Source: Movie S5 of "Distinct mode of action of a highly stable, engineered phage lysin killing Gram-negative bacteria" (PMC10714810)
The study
The authors examine how 1D10, an engineered lysin, acts on Acinetobacter baumannii. 1D10 joins the antimicrobial peptide cecropin A (CecA, from the mosquito Aedes aegypti), a short linker, a cell wall-binding domain and an enzymatic domain that cuts peptidoglycan. They compare it with CecA alone and with a version lacking the enzymatic domain, in dilute buffer (high internal turgor pressure) or human serum (low turgor pressure).

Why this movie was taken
It is the CecA-alone condition in serum. A. baumannii strain RUH134 cells were washed in complement-inactivated human serum, mixed with 2 µM CecA immediately before the experiment, and placed on an agar pad made with 60% serum. Phase contrast, single panel, no fluorescent marker; cells appear dark on grey. The printed clock runs from 2 to 24 min over 46 frames (about 30 s apart, inferred from the clock). Scale bar 5 µm.

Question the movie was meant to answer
Does CecA alone change the shape or phase-contrast appearance of the cells in serum, and if so, how and when?

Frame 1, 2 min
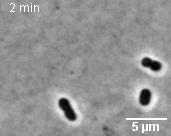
Three short rods or pairs of *Acinetobacter baumannii* still look intact about two minutes into contact with cecropin A. Each cell is wrapped in an outer membrane rich in lipooligosaccharide, a thin peptidoglycan wall that sets its shape, and an inner membrane that holds in the cytoplasm and maintains ion gradients. Two of the three narrow at the middle, deeply in one and slightly in the other, as expected of cells dividing or daughters not yet separated; the third is an unpinched rod about 2 µm long, so the cells were probably growing before treatment.

In other Gram-negative bacteria, cationic cecropins bind the anionic outer surface, then insert into and permeabilise the membranes. CecA has no enzyme to cut peptidoglycan, and serum keeps turgor low, so the movie asks whether membrane attack alone can change cell form or density.

Phase contrast reports mainly the dry mass packed in the cytoplasm. All three are uniformly dark with sharp, smooth edges, so they retain most of their contents, and their walls hold normal rod shapes with no bulges or ghosts. This does not prove the membranes are intact: ions could leak through small lesions while proteins stay inside. With no frame before CecA was added, very early changes cannot be excluded.

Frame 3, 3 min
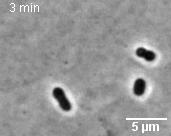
The three *A. baumannii* cells show no visible response to CecA over this minute. Each keeps its outline, its dense, dark cytoplasm and its sharp edge, and neither the deep nor the shallow constriction changes measurably. They all shift by the same amount along with specks in the pad, so this is drift of the pad or stage rather than motility.

By about three minutes, then, the envelope has not opened enough to release a visible share of the cytoplasm's proteins and ribosomes, and the wall still holds each cell's shape. CecA may already be bound to the outer membrane, or may have made small ion-leaking lesions, but phase contrast would probably miss both. Serum components could also be slowing the peptide. The unchanged constrictions do not show that division has stopped, because one minute is too short to see much growth or septation.

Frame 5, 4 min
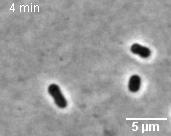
The deeply pinched *A. baumannii* pair shows the first possible response to CecA: its waist looks shallower at each step over this minute, while its overall length barely changes. All three interiors stay as dark relative to the surrounding pad as before, the unpinched rod keeps its size and no cell bulges or empties.

Normal division deepens a constriction, so growth would not explain this. CecA may be loosening the envelope at the division site, letting the outer membrane lift or cytoplasmic material enter the periplasm and fill the notch. In *E. coli*, the membrane-active peptide LL-37 attacks septating cells first, starting at the septum (PMC5509375), and cecropin A also permeabilises locally, which makes that site plausible here.

The dark bodies of the other cells broaden slightly over the same minutes, so a settling focus could soften the waist too, and this remains tentative. The wall still holds the rod shapes, and most dry mass is retained.

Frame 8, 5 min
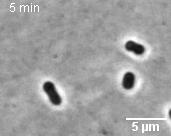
The *A. baumannii* cells still hold their shape and their contents five minutes into CecA exposure. Their interiors look a little lighter than a minute ago, but the surrounding pad has lightened by about as much, so no general fall in cytoplasmic density is shown. The one exception is in the shorter pinched pair, where one half is a little paler than her sister. No cell bulges, bends or empties, and the outlines stay sharp.

That single paler half may be the first cell compartment to react. CecA could have opened limited lesions in its membranes, so that ions and water begin to move while the intact peptidoglycan keeps the rod in form. The difference is small and needs to continue before it counts as a response. If the two halves are already sealed daughters, each with its own inner membrane, one could react before the other, but a closed septum cannot be seen here.

The shorter pair's notch does not become shallower over this minute, which weakens my earlier idea that CecA was loosening the division site. The fourth cell at the field edge has only drifted into view.

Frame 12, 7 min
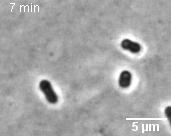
Two of the *A. baumannii* cells now begin to respond inside, about six and a half to seven minutes into CecA exposure. In the unpinched rod, a paler patch appears near one pole late in the interval and strengthens by seven minutes, while the rest of the cell lightens a little. A similar spot forms in the half of the shorter pair that was already slightly paler. The longer pair stays evenly dark, and no length, width or notch clearly changes.

CecA has probably permeabilised the inner membrane enough for ions and water to move, with the cytoplasm then reorganising. The pale patches could be regions poorer in proteins and ribosomes, such as a nucleoid standing out more clearly, or places where the inner membrane has drawn back from the wall. They could also be unusually dense regions, because very dense cytoplasm can reverse phase contrast and look bright at a cell's centre. The peptidoglycan, which CecA does not cut, still holds the rods in form.

Haloes brighten around the two changing cells but not around the longer pair. A shared focus or brightness change should alter all three, so this favours a real response in those cells.

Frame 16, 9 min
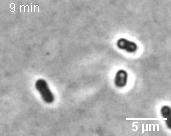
The *A. baumannii* cells are reorganising internally under CecA, each on its own schedule, while the wall still holds their form. In the unpinched rod, the pale patch near one pole brightens steadily and a second, weaker zone appears towards the other half. In the shorter pair, the first daughter's spot strengthens and its sister follows within about a minute. The cell at the field edge now has a faint spot too, whereas the longer pair stays uniformly dark. Lengths and widths barely change.

The steady build-up suggests that CecA has disturbed the inner membrane enough for ions and water to redistribute. The haloes brighten together with the pale centres, around the affected cells only, whereas simple leakage should weaken them. Cytoplasm made denser by water loss would explain both, since it bends light more strongly and can reverse phase contrast at the cell's centre. That is an inference. In *E. coli* treated with another membrane-active peptide, LL-37, cells do shrink as the inner membrane is breached, presumably by losing osmolytes (PMC5509375). A nucleoid standing out within dense cytoplasm could add to the pattern.

The longer pair keeps both its density and its halo, so a focus shift common to the field cannot be the cause, though tilt of single cells remains possible. No cell bulges or bursts.

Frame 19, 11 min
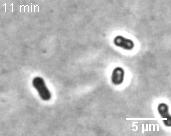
The internal reorganisation of the *A. baumannii* cells continues gradually and reaches more cell halves, while the walls still set their form. Both daughters of the shorter pair now have a distinct pale centre inside a dark rim, with the later one catching up. In the unpinched rod, the polar patch persists and the weaker zone lengthens along the cell axis towards it. The spot in the edge cell becomes clear, whereas the longer pair still shows none.

One pale centre per daughter fits a rearranged nucleoid or a phase reversal through the thickest, densest cytoplasm. The persistent bright haloes and dark rims argue against wholesale loss of contents. CecA has probably disturbed ion and water balance enough to redistribute the cytoplasm, though local tilt or focus could add to the pattern. The longer pair's lag may reflect less bound peptide, a different growth state, or simply a different focal height. No cell bulges, lyses or visibly lengthens.

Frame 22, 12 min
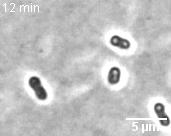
The *A. baumannii* cells continue the same slow internal change under CecA, and it now reaches the longer pair. In the shorter pair the later daughter's pale centre catches up with her sister's, whose own has stopped brightening. The unpinched rod's two zones now nearly join along its axis, and the edge cell, drifting further into view, seems to have a paler centre in its second half too. In the longer pair, one half and the waist begin to lighten. Lengths hold and no cell bulges, so the uncut peptidoglycan still sets the form.

The longer pair's halo starts to spread just as its interior lightens, while the haloes of the unpinched rod and shorter pair have stopped growing. The whole field brightens at this point, which makes every halo look wider, but against the surrounding pad only the longer pair's gains. Pale interior and stronger halo therefore come together in each cell at its own time, about five minutes later here than in the first cells.

A focus drift common to the field would not do this. It fits CecA breaching one inner membrane after another, with the cytoplasm then losing water and condensing, although density itself is not measured here. Dark rims suggest most dry mass remains inside.

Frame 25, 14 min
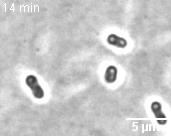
The longer *A. baumannii* pair, the last to stay uniformly dark, now passes through the internal change under CecA as the first cells start to come out of it. One of its halves gains a faint pale centre that strengthens over the interval, its waist lightens alongside, and the sister half lightens more weakly. Meanwhile the first daughter of the shorter pair and the unpinched rod begin to darken again slightly, although their pale centres remain obvious. The later daughter of the shorter pair is at about her palest. Lengths and notches hold, and no cell bulges or bursts.

The haloes follow the same split, widening around the longer pair and narrowing around the other two. Opposite trends in neighbouring cells cannot come from one slow focus drift, so each cell seems to run through its own sequence. The longer pair is thus delayed rather than resistant.

Staggering between halves, also seen earlier in the shorter pair, would fit daughters already sealed off by a septum, each inner membrane losing its ion and water balance separately. That is a guess, because septum closure cannot be seen. The pale waist could be a place where the cytoplasm is thinner or has begun to draw back from the division site.

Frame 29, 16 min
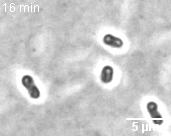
The first *A. baumannii* cells to respond to CecA are now past their peak and slowly darkening again, while the last is still approaching it. In the unpinched rod, both the polar patch and the axial pale zone fade, the axial zone more. Both daughters of the shorter pair lose some of their pale centres, the first to respond losing most. In the longer pair the first half still brightens, her sister lightens faintly in the middle, and the waist between them has become a visible grey band. Lengths hold and no cell swells or bursts.

The order of darkening follows the order of paling, which points to a sequence inside each cell rather than a steady state. If the pale centres came from overly dense cytoplasm reversing phase contrast, a gradual fall in density would make them dark again. Slow leakage of proteins and metabolites through CecA lesions could cause that, and so could water flowing back in. Recovery of the membrane is a third possibility, and these cannot be told apart here.

The load-bearing wall appears intact, as expected if CecA leaves the peptidoglycan uncut. No cell visibly grows, which suggests stalled growth, though without untreated cells the cause stays open.

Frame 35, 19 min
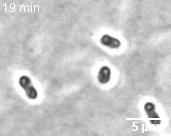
The *A. baumannii* cells are now at different points of the same internal cycle, with their walls holding. In the unpinched rod, the axial pale zone darkens until it is nearly gone while a polar patch persists. In the shorter pair both pale centres fade, that of the daughter who responded first further along than her sister's. The edge cell's spot sharpens into a small centre ringed by dark cytoplasm. The longer pair's first half has a similar ringed centre, close to its strongest in this interval.

These differences in timing between neighbours are hard to explain by a shared focus shift. Cytoplasm that CecA had made denser may now be thinning again, by losing dry mass through membrane lesions or by taking water back up. Darkening alone does not rule out protein loss, because phase contrast need not rise and fall simply with density once it has reversed.

The longer pair's waist behaves differently. It keeps growing greyer, more on one side, while dark cytoplasm remains in both halves. The cytoplasm may be drawing back from the division site, or the envelope there may be loosening. No cell clearly bulges, lengthens or lyses, consistent with load-bearing peptidoglycan left uncut.

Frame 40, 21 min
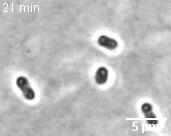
All the *A. baumannii* cells are now on the darkening side of the cycle, while the wall keeps their form. In the unpinched rod, the axial zone has gone and mainly a small polar spot remains. In the shorter pair, the later daughter loses much of her pale centre, following her sister. The longer pair's first half, the last to turn pale, now darkens too, while the edge cell keeps its sharp, ringed centre.

Haloes shrink as the centres darken, as they grew when the centres paled. Both would follow if the cytoplasm first became denser and then lost optical density again. In the same paper's serum movies of 1D10 and of the version without the enzyme, neighbouring cells run through such a cycle at different times on a steady background, so it does not need a focus change. Leakage of dry mass, water re-entry and partial recovery remain possible causes of the second phase.

The longer pair's waist stays grey although both halves darken around it, so it is separate from the fading centres. This fits a gap at the division site holding little cytoplasm. No cell bulges, lengthens or lyses.

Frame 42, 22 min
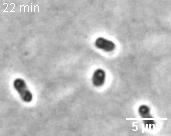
The *A. baumannii* cells keep their rod form 22 minutes into CecA exposure, while their interiors continue towards even density. Both daughters of the shorter pair nearly lose their pale centres, the unpinched rod keeps a smaller polar spot, and the ringed centres of the edge cell and the longer pair's first half dim together. Haloes shrink alongside, but cell edges stay equally sharp, so fading optical density of the cytoplasm is more likely than refocusing. Similar darkness to the start does not show recovery, since cells may have lost solutes or protein on the way.

The longer pair's waist goes the other way: it becomes greyer while the centres fade, and the grey zone reaches further into the second half. The outline there looks partly filled in. The edge cell also seems greyer between its dark ends, though the scale bar hides part of it.

This revives my 4-minute idea that CecA affects the division site, perhaps with cytoplasm drawing back from the septum and dilute periplasm filling the gap. In *A. baumannii* treated with a housefly cecropin, electron microscopy shows the outer membrane distended away from the inner one (PMC4032720). Normal late division could also leave a low-density waist. No cell lyses or clearly lengthens.

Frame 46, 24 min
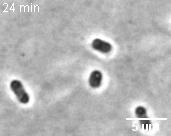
After 24 minutes with CecA, all the *A. baumannii* cells keep their rod form and have lost nearly all their pale centres. The ringed centres of the longer pair and the edge cell all but vanish, the shorter pair is nearly uniform, and the unpinched rod keeps only a small polar spot, where it first turned pale. Lengths are unchanged since the start. The shorter pair's notch has filled and its body looks slightly wider, by roughly 0.1 µm, close to the limit of what can be judged here.

The cells have thus passed through a transient internal change, which their different timings make hard to call optical. A likely reading is that CecA opened the inner membrane, the cytoplasm condensed as water and solutes left, and density then fell again through leakage or slight swelling. Phase contrast cannot say which, nor whether cells live.

The longer pair's waist is the change that remains. It stays grey between dense ends, the grey zone has widened into the second half, and its outline is now nearly straight-sided. The edge cell has a similar grey waist, partly hidden. The cytoplasm has perhaps drawn back from the septum, with dilute periplasm beneath a lifted outer membrane, though normal late division cannot be excluded. No cell lyses, as expected with peptidoglycan uncut and turgor low.

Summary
*Acinetobacter baumannii* holds its dense cytoplasm within an inner membrane, a shape-setting peptidoglycan wall and an outer membrane. In other Gram-negative bacteria, cecropins permeabilise the membranes, and CecA has no enzyme to cut the wall. At 2 min the cells are dense and smooth-edged, two of the three visibly pinched as if dividing. By 5 min the shorter pair's notch is a little shallower, with no general loss of density. From about 6.5 to 7 min pale centres with dark rims appear, one cell half after another: first in the unpinched rod and one daughter of the shorter pair, then her sister and the edge cell, and from about 12 min the longer pair. Each cell's halo strengthens with its own centre. The centres peak at about 11 min in the first cells and 16 to 17 min in the last, then darken again in roughly the same order. CecA has probably opened the inner membranes, so that the cytoplasm first condensed and then lost density.

Changes at division sites outlast this cycle. By 24 min the longer pair has a grey, nearly straight-sided waist, the shorter pair's notch is almost filled, and the edge cell is grey between its ends. The rods neither lyse nor lengthen, so their walls still bear the load.

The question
Yes for phase-contrast appearance, only slightly for shape. CecA-treated cells in serum develop pale, dark-rimmed centres from about 7 min and lose nearly all of them by 24 min. The change is gradual and staggered. Before 12 min the longer pair keeps its density and halo while its neighbours change, and later the trends run in opposite directions, so a shared focus drift cannot explain it. The paper's serum movies of 1D10 and of the version without the enzyme show a similar cycle, starting between about 6 and 10 min, so the enzyme is not needed. CecA in dilute buffer also gives pale centres, within about 2 min of the first frame for one daughter, and they persist to that movie's end at 12 min. Shape changes are limited to filled notches, a grey waist from about 12 to 14 min, and perhaps 0.1 µm of late widening. There is no lysis, gross swelling or elongation. With about four cells and no untreated control, attribution to CecA rests on the companion movies, and killing is not tested.

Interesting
First, the pale centres come with brighter haloes, which simple leakage should not cause. Dense cytoplasm reversing phase contrast fits better; in the 1D10 serum movie one cell shortens by about a tenth as its centre turns pale. I am fairly confident that the cycle is real, moderately that it is condensation. Later darkening could be leakage, water re-entry or recovery. Quantitative phase imaging with a membrane-permeability dye would separate these.

Second, density falls at the longer pair's waist while the outline there fills in. The inner membrane may have retracted from the septum, with dilute periplasm beneath a lifted outer membrane, as electron microscopy suggests for another cecropin on this species (PMC4032720). I am moderately confident in the change, less in the cause, since late division could leave a pale gap. Periplasmic and cytoplasmic fluorescent proteins plus an outer-membrane dye, with untreated controls, would test it.

Third, no rod measurably lengthens over 22 min, the unpinched one staying near 2 µm. CecA may have stopped growth, but serum, washing or the pad could too. Untreated pads, membrane-potential dyes and plating after washout would test it.

